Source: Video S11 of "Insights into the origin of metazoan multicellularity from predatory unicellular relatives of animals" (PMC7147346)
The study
The authors describe the cell forms, ultrastructure and life cycle in culture of three newly found unicellular relatives of animals, using light and electron microscopy. This movie shows one of them, Syssomonas multiformis (clone Colp-12), isolated from a freshwater pool in Vietnam.

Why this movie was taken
It is part of the light microscopy description of living, untreated cells. Clonal cultures were observed at 22 °C and grown with the flagellate Parabodo caudatus and the bacterium Pseudomonas fluorescens as food, so other organisms may be in view. There is no fluorescent marker; colours come from the optics and camera. The paper describes differential interference contrast with a 63x water immersion objective. The first and last frames differ in optics and apparent magnification, so the file probably joins separate clips; the number of clips and where they change are not stated. Swimming Syssomonas cells are 7–14 µm across with one flagellum; cysts are about 5 µm. No scale bar, clock or labels are visible in these two frames; frame interval and playback speed are not given.

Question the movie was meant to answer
How are the cells arranged relative to one another, and does this change over time?

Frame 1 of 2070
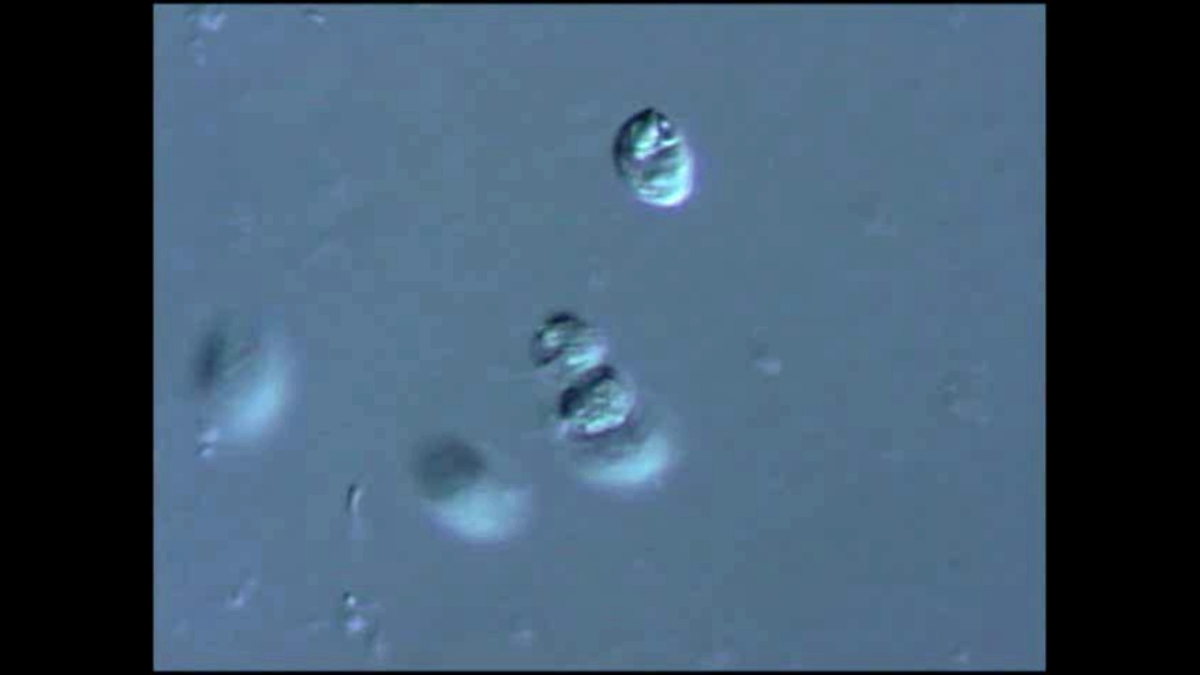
Syssomonas multiformis is a single-celled predator from a lineage close to animals, so how its cells associate bears on how animal multicellularity may have begun. The swimming cell is driven by one posterior flagellum and, according to the published description, feeds on other flagellates such as the Parabodo supplied here. It can also become amoeboid, encyst, or join others in loose, temporary clusters. Such groups can arise by cells coming together or by daughters staying attached after division, and the movie asks which arrangements occur and whether they last.

At this moment the population is mostly dispersed. One ovoid cell lies alone, its granular, uneven interior probably holding food vacuoles and reserves. Nearby, two smaller rounded cells lie against each other, with a third, out-of-focus body partly overlapping the second. Two more blurred cells sit at other depths, so the third may only appear to join the row. The close pair could be adhering cells, recent daughters, or a Syssomonas with prey; one frame cannot separate these. No flagellum is clearly resolved, so swimming cannot be judged. The tiny rods and specks around them are probably food bacteria and debris. Whether the pair moves as a unit will test true attachment.

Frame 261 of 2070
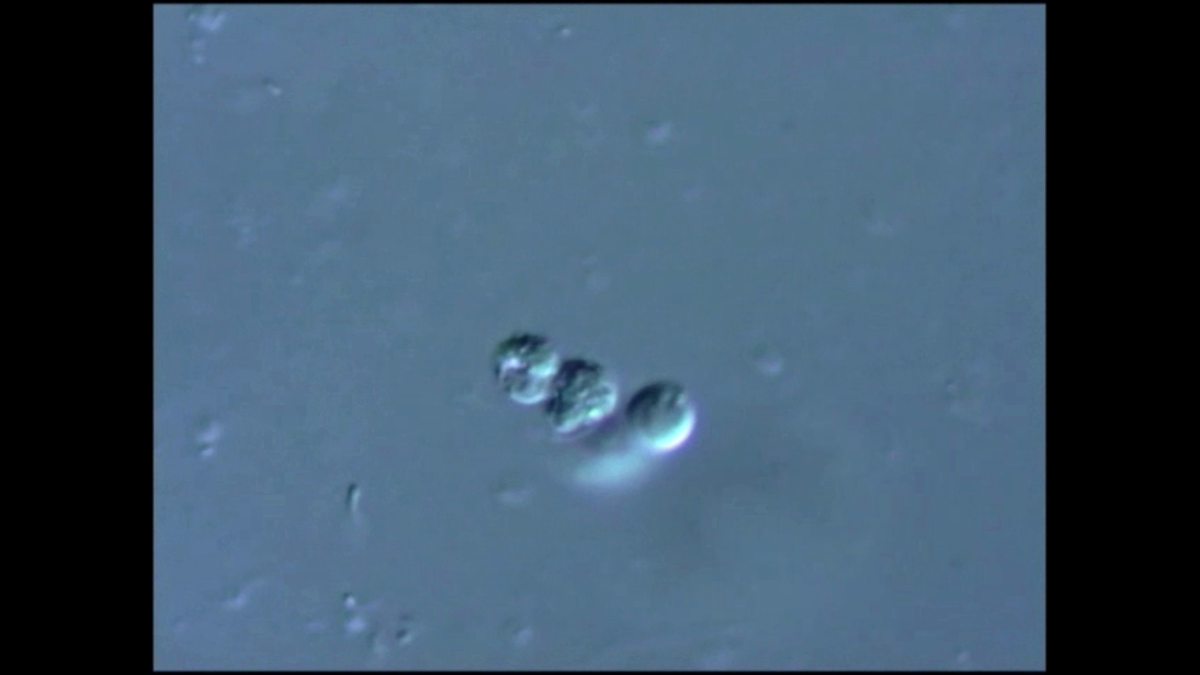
Three Syssomonas cells are holding together as a short chain, and this settles the earlier doubt about the third member: when the focal plane moved off the debris layer, all three bodies stood sharp and end to end. Each is about 10 µm across by the scale bar that briefly appears, which fits swimming-type Syssomonas better than 5 µm cysts.

The row swings and tilts in depth while the debris below stays put, yet the cells keep their order and contacts, so they are probably adhering rather than just overlapping. A thin flagellum extends beside the first two cells. Flagella pushing in different directions would probably turn such a group without carrying it far, although a tether to the substrate would do the same.

The solitary cell has left and others have passed through. A rounded, smoother-looking cell now lies close to the blurred third member. It could be joining or only passing at another depth. Whether the trio arose by aggregation or incomplete separation after division remains open.

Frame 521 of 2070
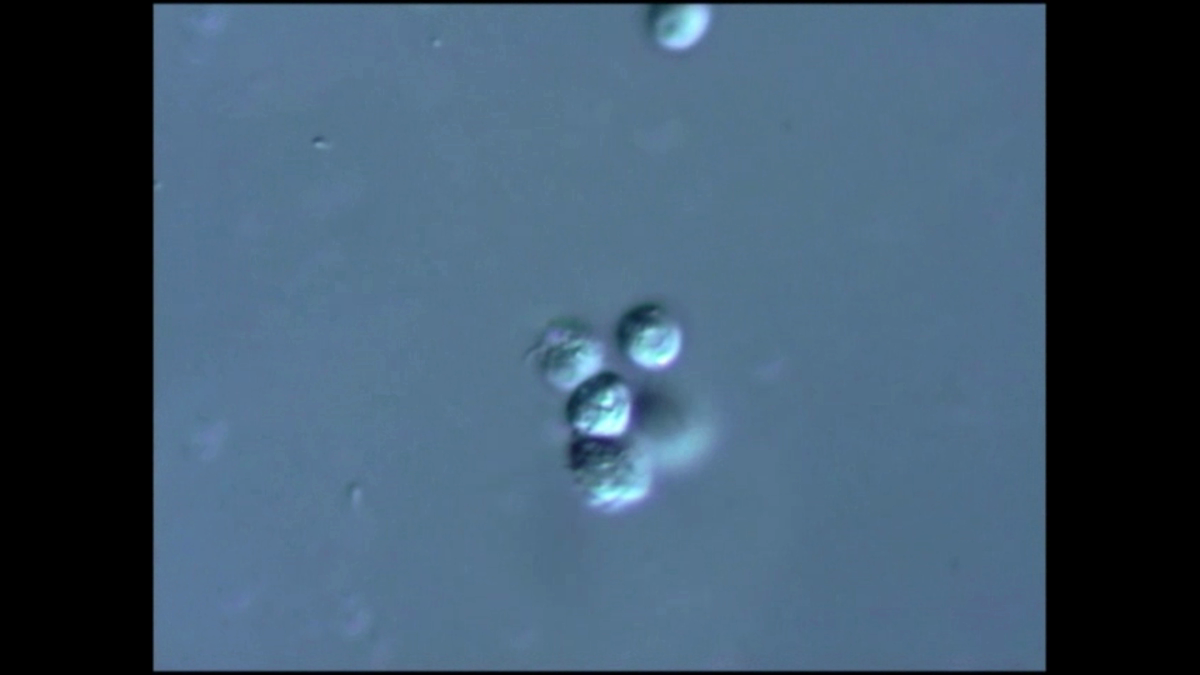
The group has probably grown from three cells to four. The chain keeps its original order, while a rounded fourth cell now sits beside the first two members, making a branched cluster. The newcomer was earlier nearer the third cell, so it either shifted around the chain or the group rolled; a different cell replacing it cannot be excluded.

After that, the four hold almost the same arrangement while ovoid cells, probably swimmers, appear nearby and leave. This contrast suggests adhesion rather than a chance meeting, and it favours cells being added from outside, at least for this member. A narrow gap still separates the fourth cell from its neighbours in this view, so any contact may be slender or at another depth.

Fine projections fringe the outer side of the first cell; they could be a flagellum, thin pseudopodia or attached bacteria. A fifth, blurred cell now lies beside the second and third, perhaps only passing at another depth. No cell divides or visibly fuses.

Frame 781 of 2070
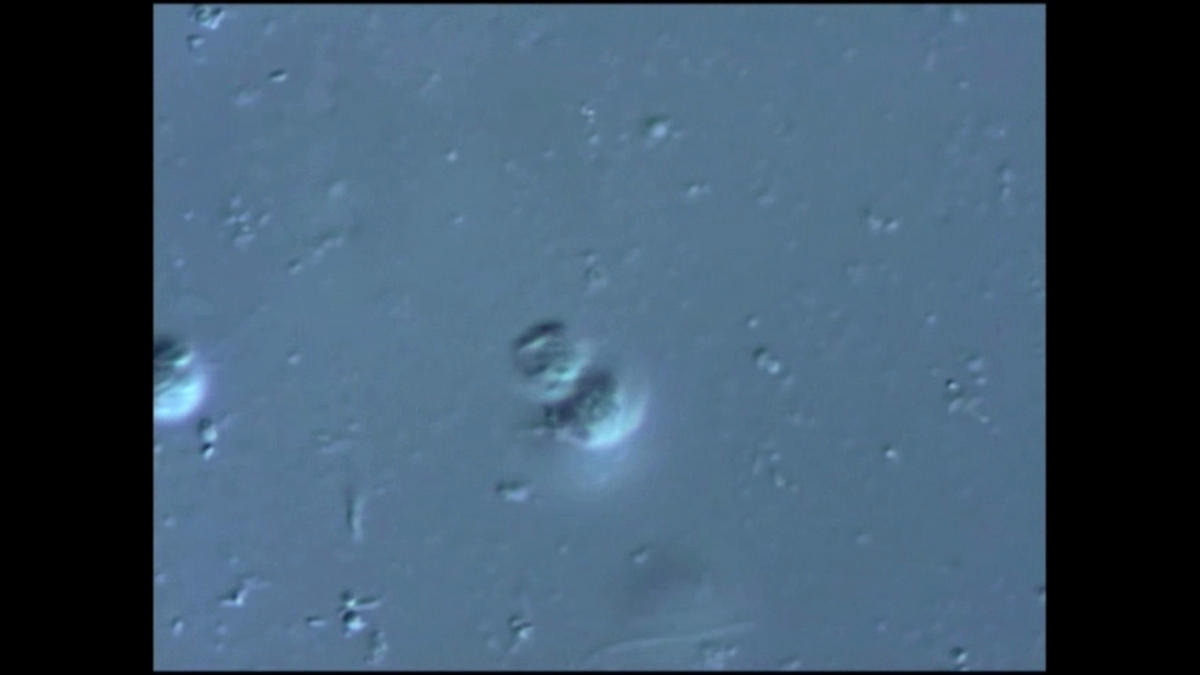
The group shrinks from four cells to a pair, because its bonds can be undone even after long contact. The fourth cell swam free soon after the last note, turning from round to ovoid as it left, so its membership was only temporary. Other ovoid cells then lay against the second and third members for short periods and moved on, as expected for brief collisions or weak adhesion.

The third member, about 11-12 µm across and part of the row since the start, then came away while a visitor lay beside it. Two cells swam off in different directions, and the pair stood alone in the same focal plane, so tilting out of focus does not explain the loss. The visitor may have jostled it loose, or its own flagellum may have pulled it free.

The first two cells keep their contact. Haze around the second cell now shows another cell overlying it at a different depth, either passing or beginning to attach.

The pair barely travels over the debris, and granular material stays beside the second cell whenever focus reaches that lower layer. This favours anchoring to the substrate, perhaps through sticky bacteria or a thin cell extension. No division or fusion is visible.

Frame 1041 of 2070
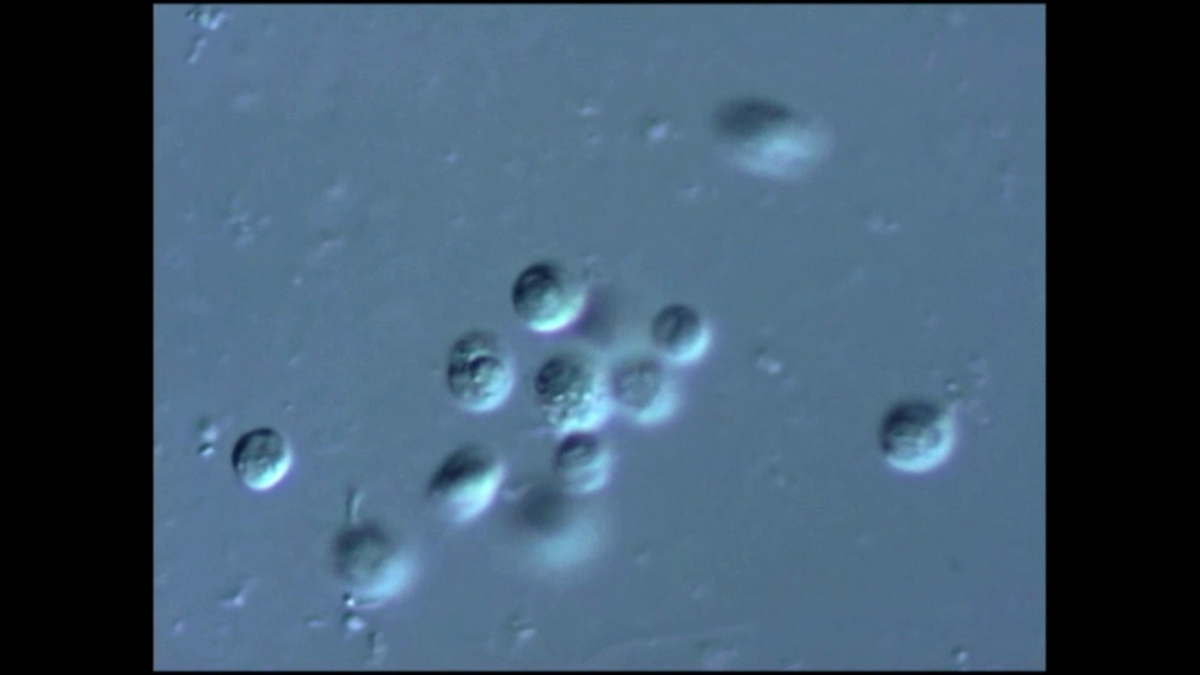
The group rebuilds itself from outside: the cell that had been overlying the pair slid to the free side of the second cell and took the lost third place, so three cells again stand in a row. This new third is smaller than the old one, about 9-10 µm against 11-12 µm, so it is probably a recruit, although the return of the original cannot be fully excluded. It has kept its place since, while others lay against the row, briefly making a group of five, and shifted or left.

Swimming cells also gather around the group, and the field goes from a few cells to about a dozen. No cell divides in view, so the increase probably comes from arrivals.

The row is now coming apart at its other end. The first cell, in contact with the granular second one since the start, has moved off it, leaving a clear gap, while both remain in view. A small cell, about 8 µm across, has meanwhile come to lie against the second cell.

Reversible adhesion would explain both gains and losses. The arrivals may be following a chemical cue. Companion movies of this study show related Pigoraptor feeding jointly on a dead Parabodo, but no shared prey is visible here, and chance swimming could also contribute.

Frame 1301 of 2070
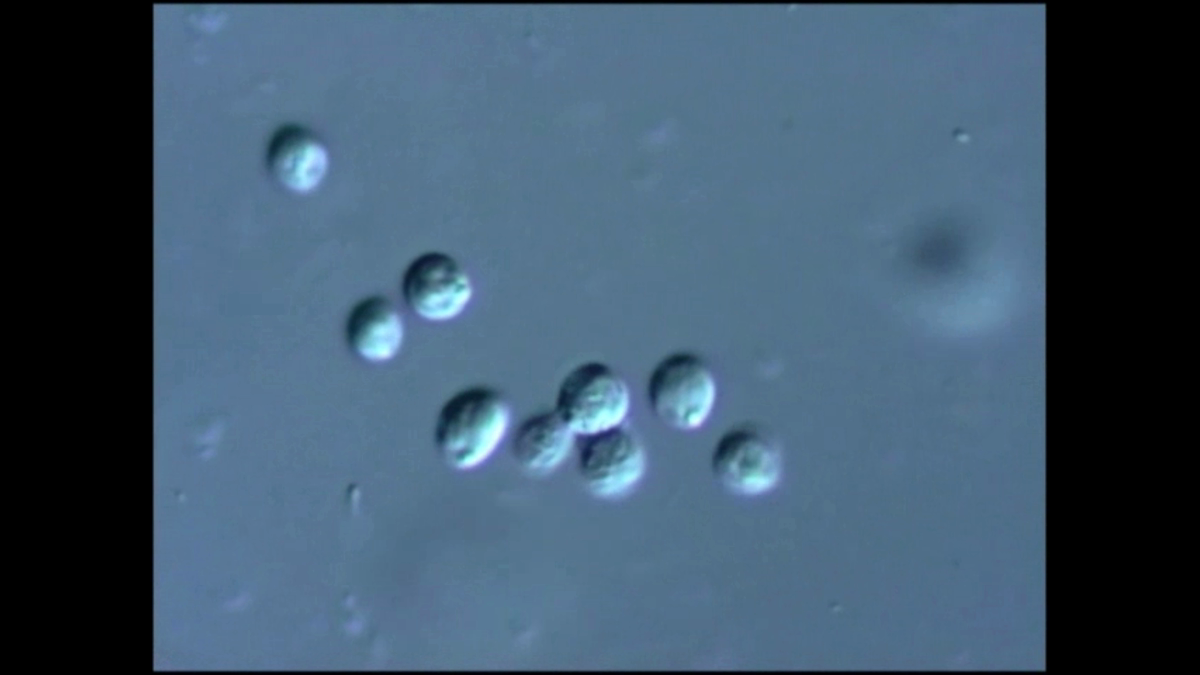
The group keeps its form of three while exchanging its members, and the granular middle cell is its only lasting founder. The first cell drifted from it until their centres were about 20 µm apart, hovered nearby at another depth and was then no longer there. The small cell that had come to lie against the middle one has kept its contact, and so, as far as it can be followed through blurred frames, has the cell that took the third place earlier.

The three now form a compact V, with both neighbours against the middle cell and close to each other. This shape comes from the replacement of one partner and the pivoting of the two that remain, rather than from folding of the starting row. The middle cell stays over almost the same patch of debris, so it is probably the anchored one and the others attach to it.

Smoother, ovoid swimmers also come close, and some seem to touch the group, but these do not stay. What makes some contacts last is not shown; stickier surfaces or cell condition are possible. Incomplete separation after division is an unlikely source of the two present neighbours, because both appear to have arrived from outside. No division, fusion or shared prey is visible.

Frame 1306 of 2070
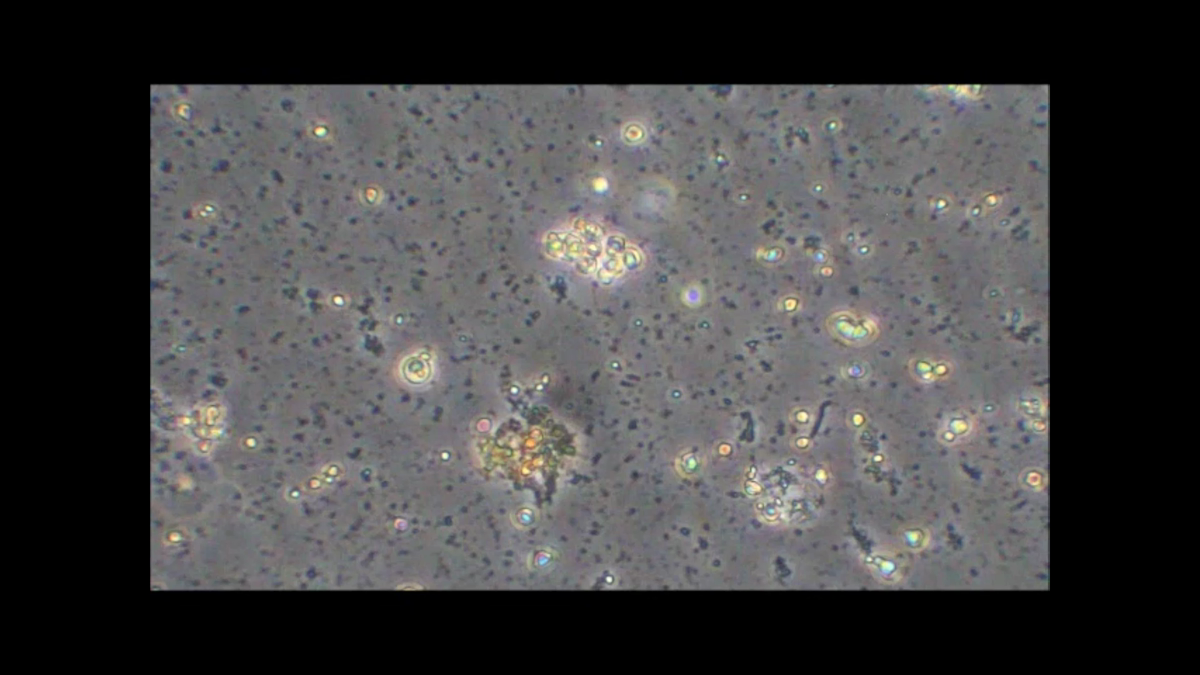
This is a separate clip, probably of another culture or region, so the trio's fate is unknown and the larger groups here cannot be read as its growth. At this wider, phase-contrast view, the population shows several degrees of association at once: many single cells, some pairs and triplets, and one compact clump of roughly a dozen rounded cells pressed against one another. In the clump, individual outlines remain visible, so its members seem to be adhering rather than fused, although the published description also reports syncytium-like structures in Syssomonas.

Two other masses look different. They are granular and irregular, with a few bright cells at their edges, and may be bacterial or detrital material, or degenerating cell groups, that cells settle on. Small bright bodies could be cysts, Parabodo or small Syssomonas. Nothing visibly joins or leaves in these few frames, so whether the clump arose by aggregation or division is untested.

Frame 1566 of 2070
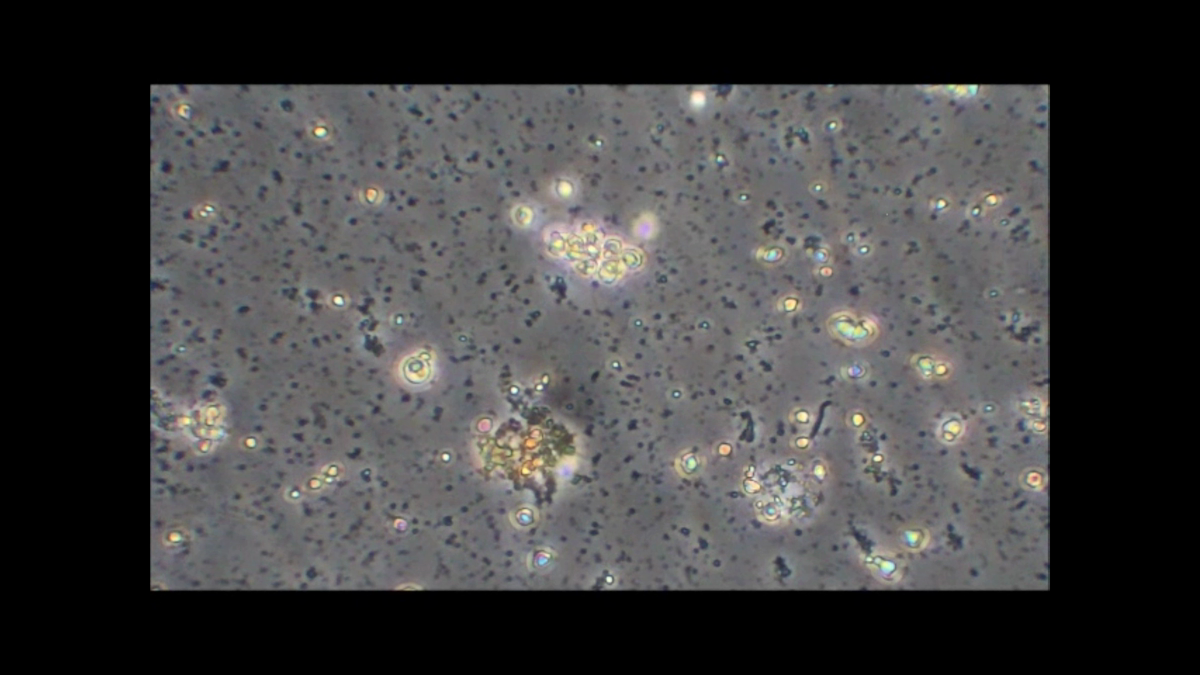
The large aggregate holds together as a stable, settled group while swimming cells visit its edge without lasting attachment. The movie's own label now identifies this clump as aggregated Syssomonas. Its dozen or so members keep nearly the same order and outlines, with only slight shifting along one edge, and unlike the earlier trio it neither swings nor tilts. Many contacts per cell, or adhesion to the substrate, would explain that stiffness.

One swimmer pressed against one end and was soon gone. Others then appeared along the margin, some overlapping it at another depth, and three blurred or rounded cells hover beside it now. Swimmers turn up here more often than around most settled cells, so a chemical cue from the aggregate is possible, though chance passes or repeated visits by the same few cells could look similar.

Most pairs and single cells elsewhere stay put, so the population contains settled and motile cells together. No division, fusion or net growth of the clump is visible, leaving its origin unresolved despite the label.

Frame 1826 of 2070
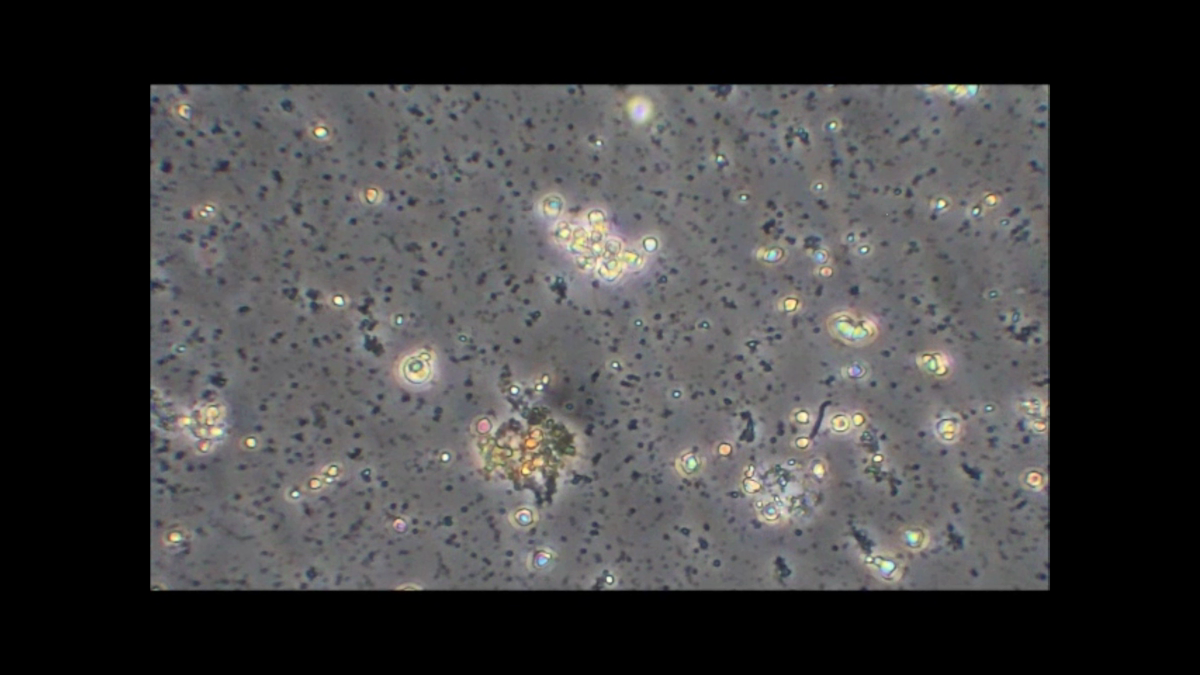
The aggregate takes in a swimmer from outside, which is direct evidence that it can grow by cells joining it. One of the cells hovering beside it came down onto the clump's upper edge early in this interval and has stayed there since as a rounded, protruding member, while other swimmers nearby came and went. My last note, that visitors do not attach lastingly, therefore no longer holds.

Later, another swimmer stopped beside one end and has held its position as a small bright round cell. It is about 8 µm across, larger than the 5 µm cysts, so it is probably a small Syssomonas, though Parabodo cannot be excluded. It may be fixed to the clump or to the substrate. A larger cell now touches or overlaps the opposite end after resting nearby, but it has only just arrived.

The older members keep their order, so growth is by addition at the rim, probably through adhesion to exposed surfaces; no division is visible. The scale bar puts the clump at about 60 µm and most of its members near 10 µm, fitting Syssomonas rather than cysts.

Elsewhere, a rounded cell has come to lie beside a settled one, making a new pair, while most others stay put.

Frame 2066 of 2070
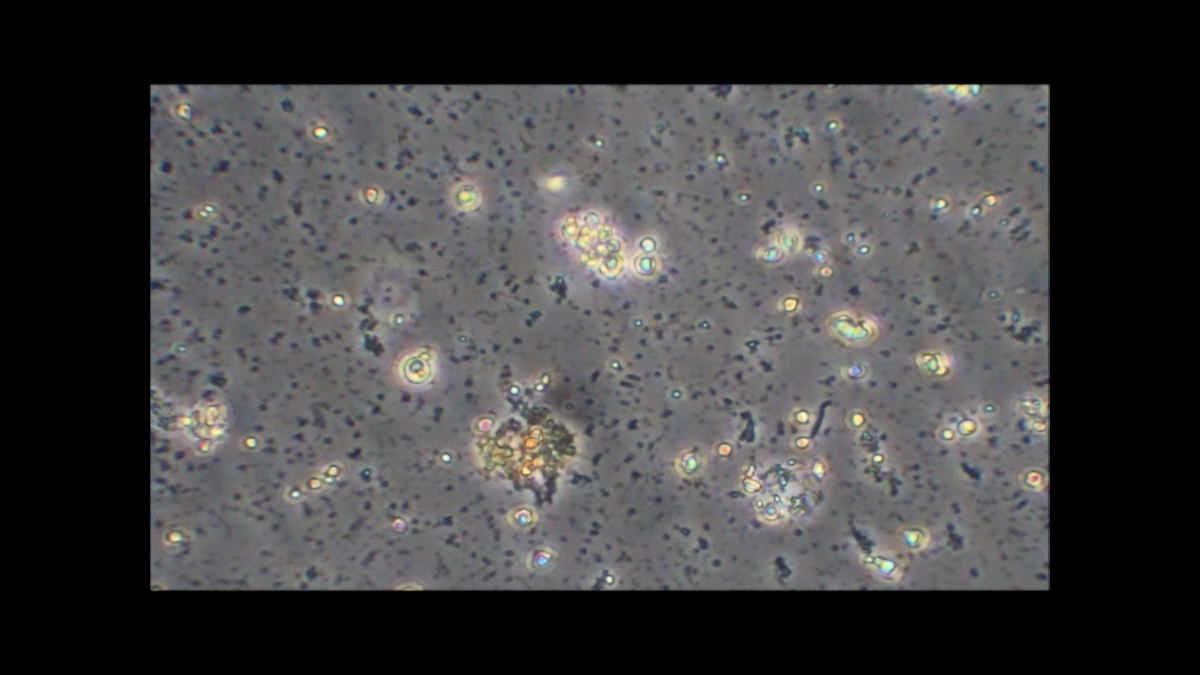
The aggregate's core persists while its rim loosens and turns over. The large cell at one end moved about the margin among other visitors, and these later left; another sat for a while on the upper edge, beside the recruit, and then departed.

At the opposite end, a marginal member first drew in against the clump, then moved outward, rounded up and came to rest several micrometres clear of it. Its position changed step by step, so it is probably the same cell letting go rather than a new swimmer filling a gap. This is the clearest sign here that a long-standing member can leave, perhaps on its way back to swimming.

The small bright cell stayed put while its neighbour moved, so it is probably fixed to the substrate beside the clump rather than held by it. The cell recruited to the upper edge remains in place.

Pairing elsewhere is also temporary: the rounded cell that had recently come to lie beside a settled one has gone again. Reversible adhesion, stronger where cells have several contacts, would explain a stable core with a changing edge. The movie therefore shows cells both joining and leaving the margin, without visible division, but not how the core first formed.

